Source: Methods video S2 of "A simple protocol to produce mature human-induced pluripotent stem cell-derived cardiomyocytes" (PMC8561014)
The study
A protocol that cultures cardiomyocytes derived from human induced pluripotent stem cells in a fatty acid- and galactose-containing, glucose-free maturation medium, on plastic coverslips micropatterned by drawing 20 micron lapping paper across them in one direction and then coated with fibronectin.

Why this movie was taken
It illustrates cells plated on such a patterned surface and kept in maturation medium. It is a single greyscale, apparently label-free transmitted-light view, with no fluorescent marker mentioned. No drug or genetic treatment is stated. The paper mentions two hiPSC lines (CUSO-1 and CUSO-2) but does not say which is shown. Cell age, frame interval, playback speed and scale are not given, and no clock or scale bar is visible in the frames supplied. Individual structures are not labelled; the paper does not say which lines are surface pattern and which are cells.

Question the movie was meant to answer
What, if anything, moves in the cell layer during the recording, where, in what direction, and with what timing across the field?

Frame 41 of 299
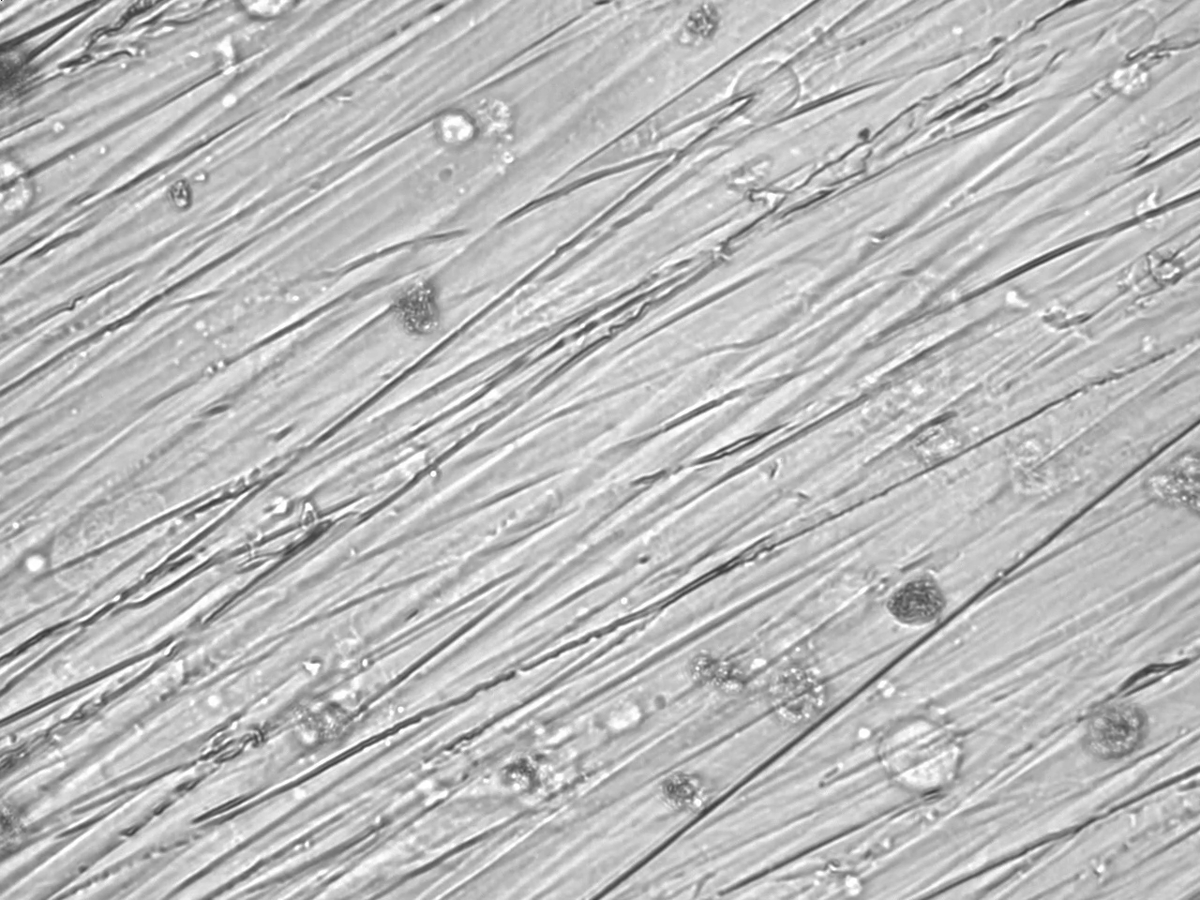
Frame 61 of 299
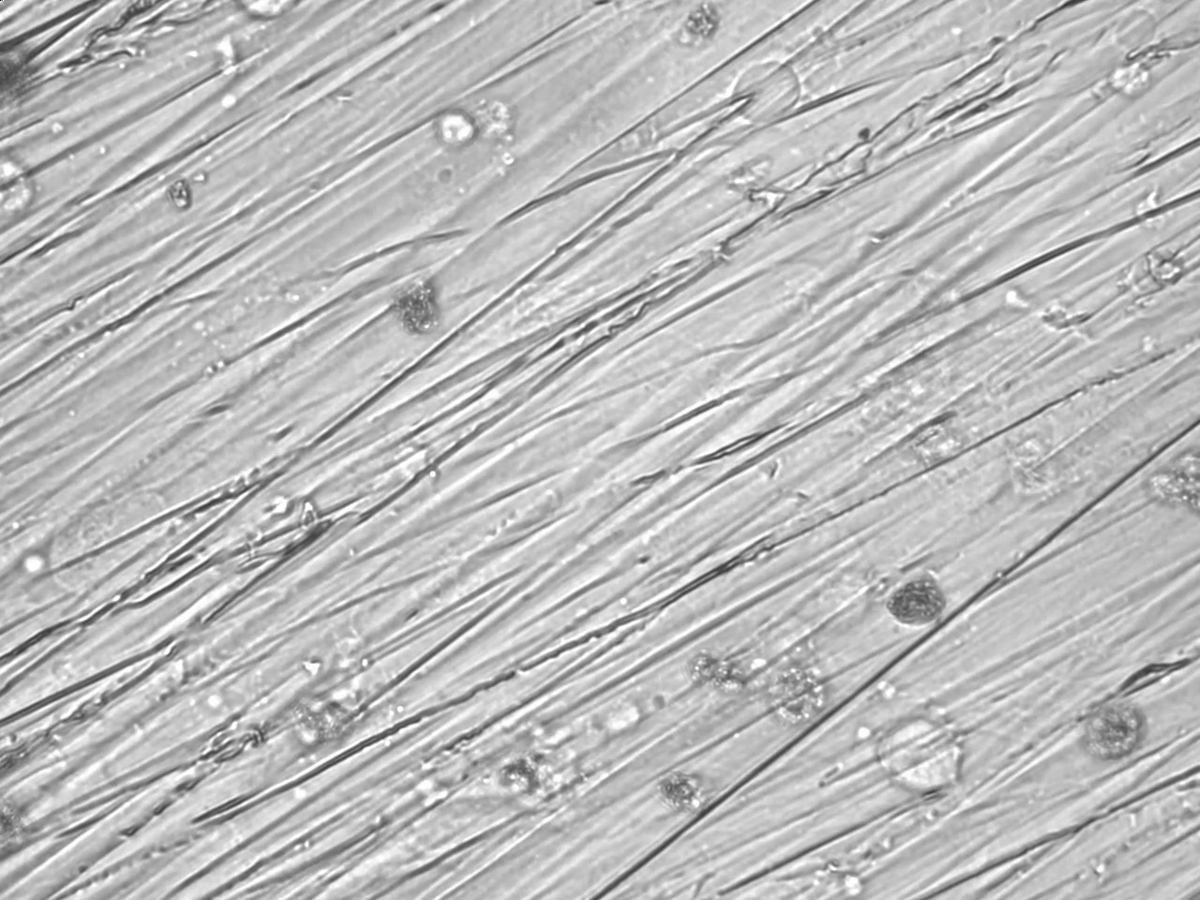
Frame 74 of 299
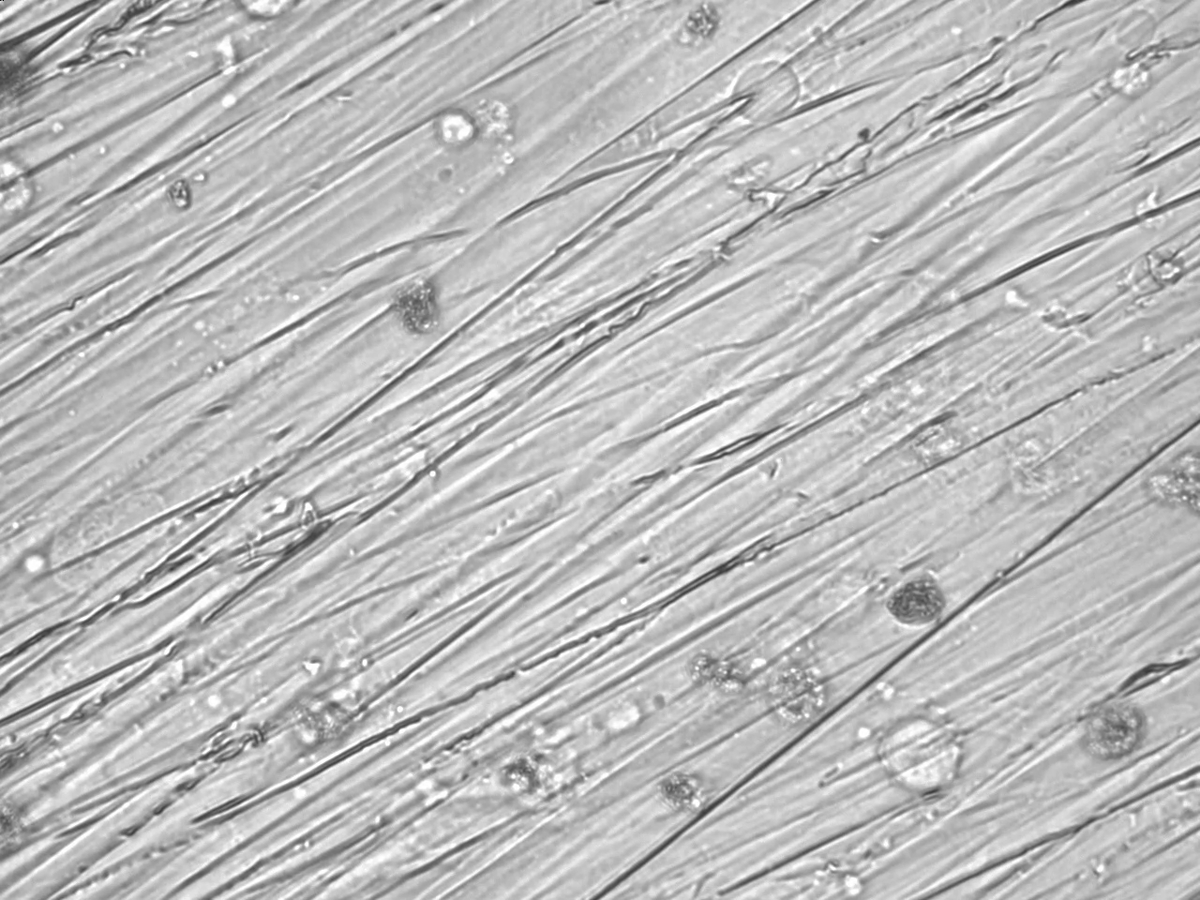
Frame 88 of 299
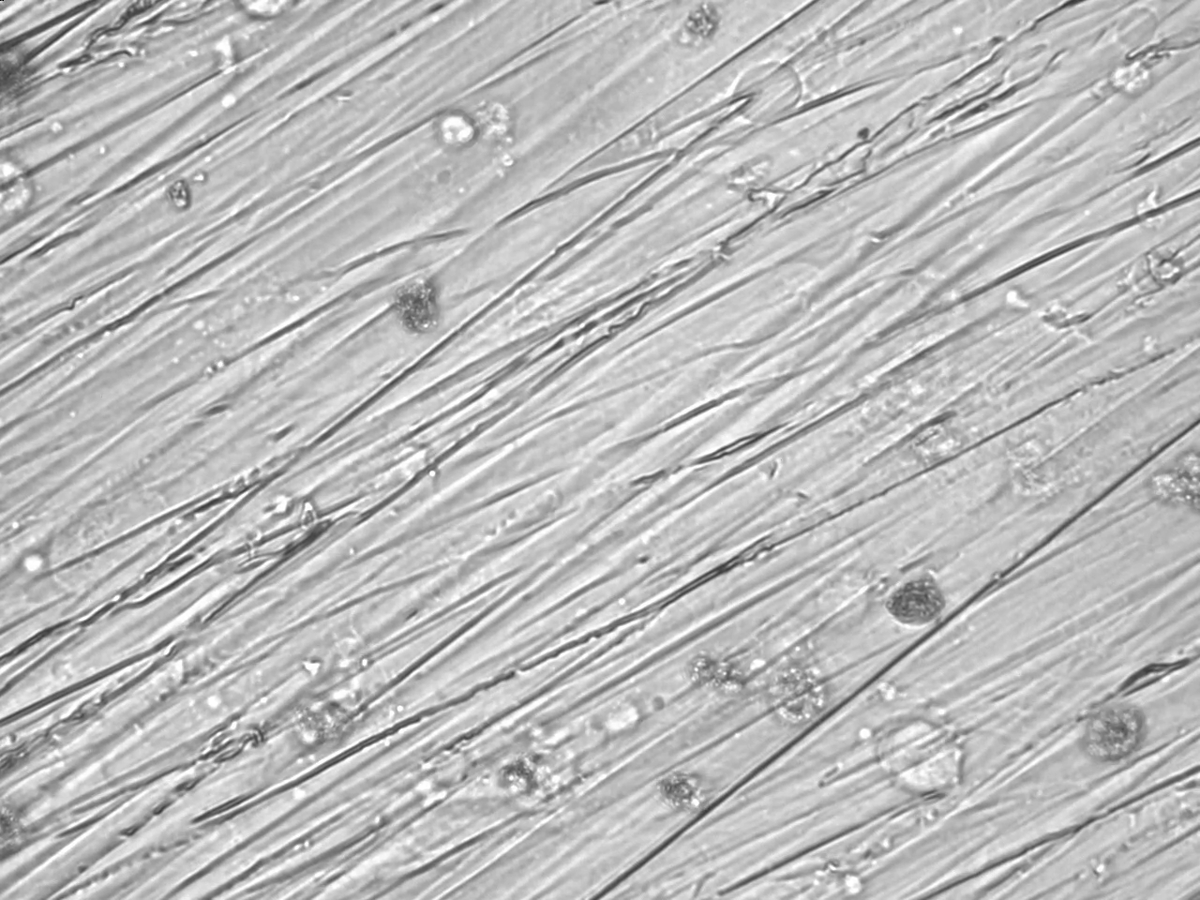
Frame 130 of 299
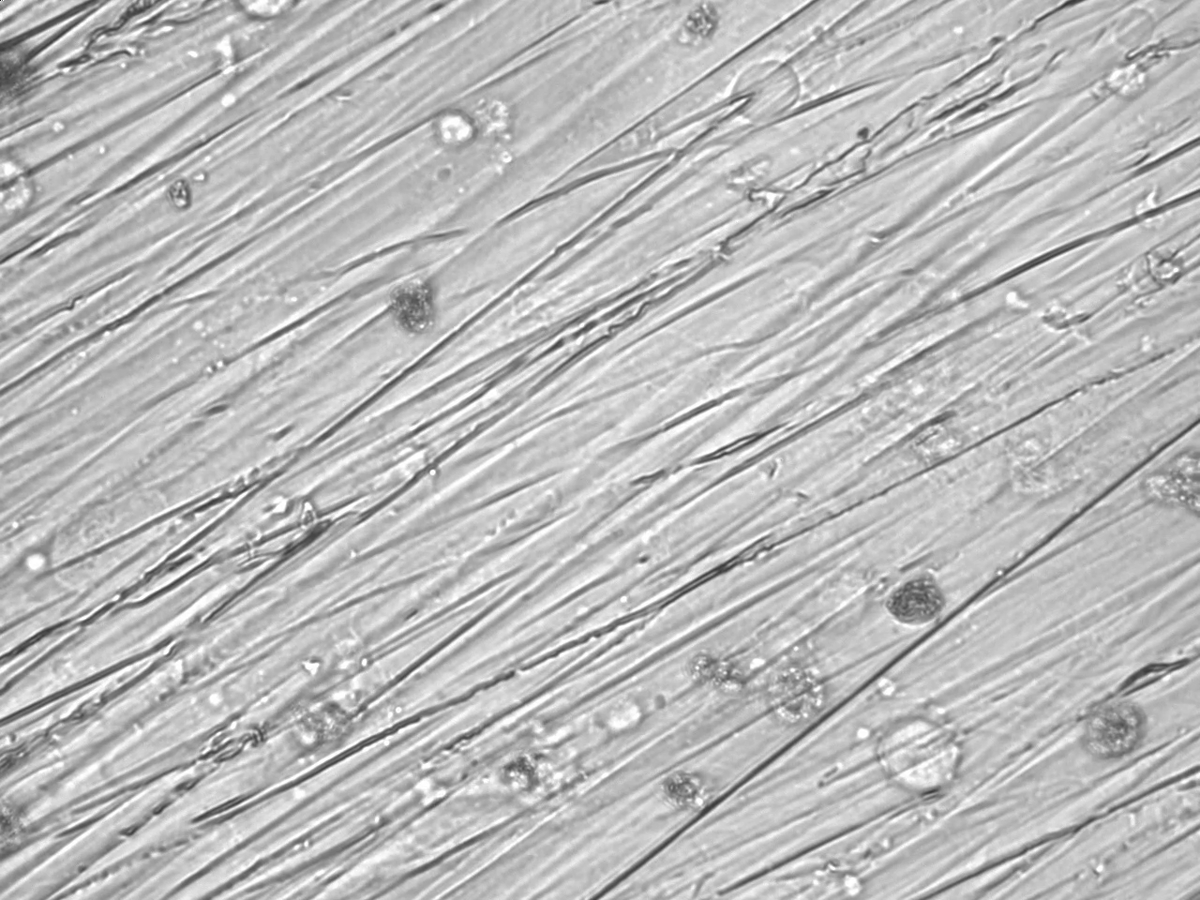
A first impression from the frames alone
Each beat interval predicts the next: short follows long, and the alternation settles near 40 frames. The noted onsets (41, 75, 129, 165, 209, 248, 288) give intervals of 34, 54, 36, 44, 39 and 40 frames. Sorted by the preceding interval, the pairs are 34 to 54, 36 to 44, 39 to 40, 44 to 39 and 54 to 36, so longer intervals are always followed by shorter ones. Deviations from about 40 alternate in sign and shrink, like a damped oscillation, which the notes only called irregular and then regular. The opening recoil suggests a pre-recording onset roughly 15 frames before the start, so a first interval near 55 would also be followed by a short one (34), but that estimate is rough. A possible cause is negative feedback through calcium: a long diastole gives a larger release, and the extra sodium-calcium exchange current could hasten the next depolarisation. With five pairs, chance or exit from a perturbation (medium change, temperature, the knock) remains possible.

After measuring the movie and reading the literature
Heart-cell sheet: long and short beat gaps alternate
In one short film of a single sheet of lab-grown human heart cells, long pauses between spontaneous beats were followed by shorter ones (and short by longer) until the rhythm evened out, and contractions were larger after longer pauses, but with only seven filmed beats this cannot be told apart from ordinary irregularity.

The tests that would settle this, a long recording and a single perturbed beat, cannot be run on a seven-beat film, and no other movie shows cells. Everything below concerns one field of one culture.

All seven beats reported by the first reader are there. Displacement after drift removal gives intervals of 33.7, 53.9, 36.4, 43.7, 39.7 and 39.5 frames, reproduced across tiles. The film opens during a relaxation; matching it to six later ones puts an unseen beat about 10 frames before the start, so the first interval was about 51.7 frames and the next was short. Steady contraction width and drift argue against large frame drops.

Neighbouring intervals correlate at -0.80 (five pairs), or -0.85 with the recovered interval (six). Shuffling gives p = 0.019 and 0.005. Yet a steady clock with independent jitter produces such values with p = 0.13 and 0.05. The perfect ordering depends on rounding, and absolute deviations run 12, 6, 14, 3, 4, 0, 0, so 'damped' holds only in part.

One premise of the calcium idea is seen: contraction was larger after longer intervals (r 0.94-0.96 for the whole-field component; weaker by tile, 80% positive, and Spearman 0.60-0.75). This is expected restitution and is known from video of sinoatrial tissue. Whether larger contraction hastens the next beat is untested: the correlation is -0.71, p = 0.11, and inseparable from interval length.

A further pattern appeared. Local motion on beats 41, 129, 209 and 288 differs from that on 75, 165 and 249. This alternating split is the best of 63 over the whole field, separates 15 of 300 non-overlapping tiles against 2 for the next equal split, and each of the seven beats is closer on average to its own group. Beats 249 and 288 follow near-equal intervals yet fall in opposite groups. But after removing a linear effect of preceding interval the split no longer leads in any region. It was also found post hoc, is weak in the last two beats, and could not be tested on the pre-film beat. I leave it as a possibility at 0.2. Pacemaker origin is unresolved.

The paper describes synchronous contraction only and, in the text and figures opened, plots no rhythm. Longer hiPSC-CM recordings usually show positive neighbouring-interval correlation, and alternans in such cells is known under isoproterenol.

Verdict: intervals real; cause untested; most likely ordinary irregularity with restitution.

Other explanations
1. Calcium/NCX negative feedback, damped (first reader). Untested: no voltage, calcium or drug. For: longer rest, larger contraction. Against: amplitude versus next interval is r = -0.71, p = 0.11, n = 6, and is collinear with preceding interval; deviations do not shrink steadily. About 10%.
2. Period-2 (alternans-like) local contraction. Against, first: when a linear effect of preceding interval is removed, the alternating split is no longer among the top four two-way splits in any of 6 regions tested, so interval-dependence may account for it; with 7 beats parity and interval are confounded, so that test has little power. Leave-one-out scores are weak for 249 (-0.12) and 288 (+0.19); the pre-film beat is unclassifiable (-0.05); the two states are not evident by eye. For: without that correction 41/129/209/288 versus 75/165/249 is the best of 63 splits in full, non-overlapping, no-lower-left and left and right halves, though in the top half 75/165 alone wins; it also leads using only latencies before the frame 251 keyframe. 15 of 300 non-overlapping tiles separate the groups, versus 2 for the next equal split. 7 of 7 beats are on average closer to their own group. Beats 249 and 288 follow near-equal intervals (39.7, 39.5) but fall in opposite groups. Parity coefficient ranks 1 of 35. About 15%.
3. Switching pacemaker site. Plane onset slopes at most 0.06 frame/100 px; early patches in 75 and 249 but not 165 suggest frame-phase aliasing. Origin unresolved at this frame rate. About 4%.
4. Jolt at frames 14-21 as sole cause. The long interval began before it and no beat followed at once. About 1%.

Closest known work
Nearest: PMC5968354 (opened): video contraction strength versus beat interval in mouse sinoatrial tissue, mostly positive, with 4 of 18 signals alternating beat to beat. Same: amplitude-interval link and alternation by video. Different: tissue, 5-min recordings. What is left as new here: only that one unpaced hiPSC-CM monolayer shows a brief run of both.
PMC6403385 (opened): interval-versus-next-interval plots in hiPSC-CM aggregates; r median 0.85, range -0.02 to 1.00, n = 21. Same measurement, opposite sign, long recordings.
PMC11666346 (opened): contraction and calcium alternans in hiPSC-CM, also when beating spontaneously, but induced by isoproterenol.
PMC3390356 (opened): imposed long-short cycles drive alternans in monolayers and hearts; paced.
PMC9541716 (opened): murine monolayers whose site of origin switches, larger switches going with longer intervals.
PMC4452796 (opened): interval variability and several activation sites in rat monolayers.
PMC12900431 (opened): phase response of hiPSC-CM spheroids.

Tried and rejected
Large frame drops: width and drift steady. Extra beat near frame 92: absent from displacement trace. Frame 251 jump: apparent keyframe; the alternating split also leads using earlier latencies only. Origin switching: first lag maps seemed to split by group, finer test inconsistent. Classifying the pre-film beat: undecided. Contraction duration versus interval: no clear pattern. Seeing two motion states by eye: no. Parity independent of interval: distance regression favoured it (R2 0.42 without, 0.81 with), waveform regression did not; left undecided.

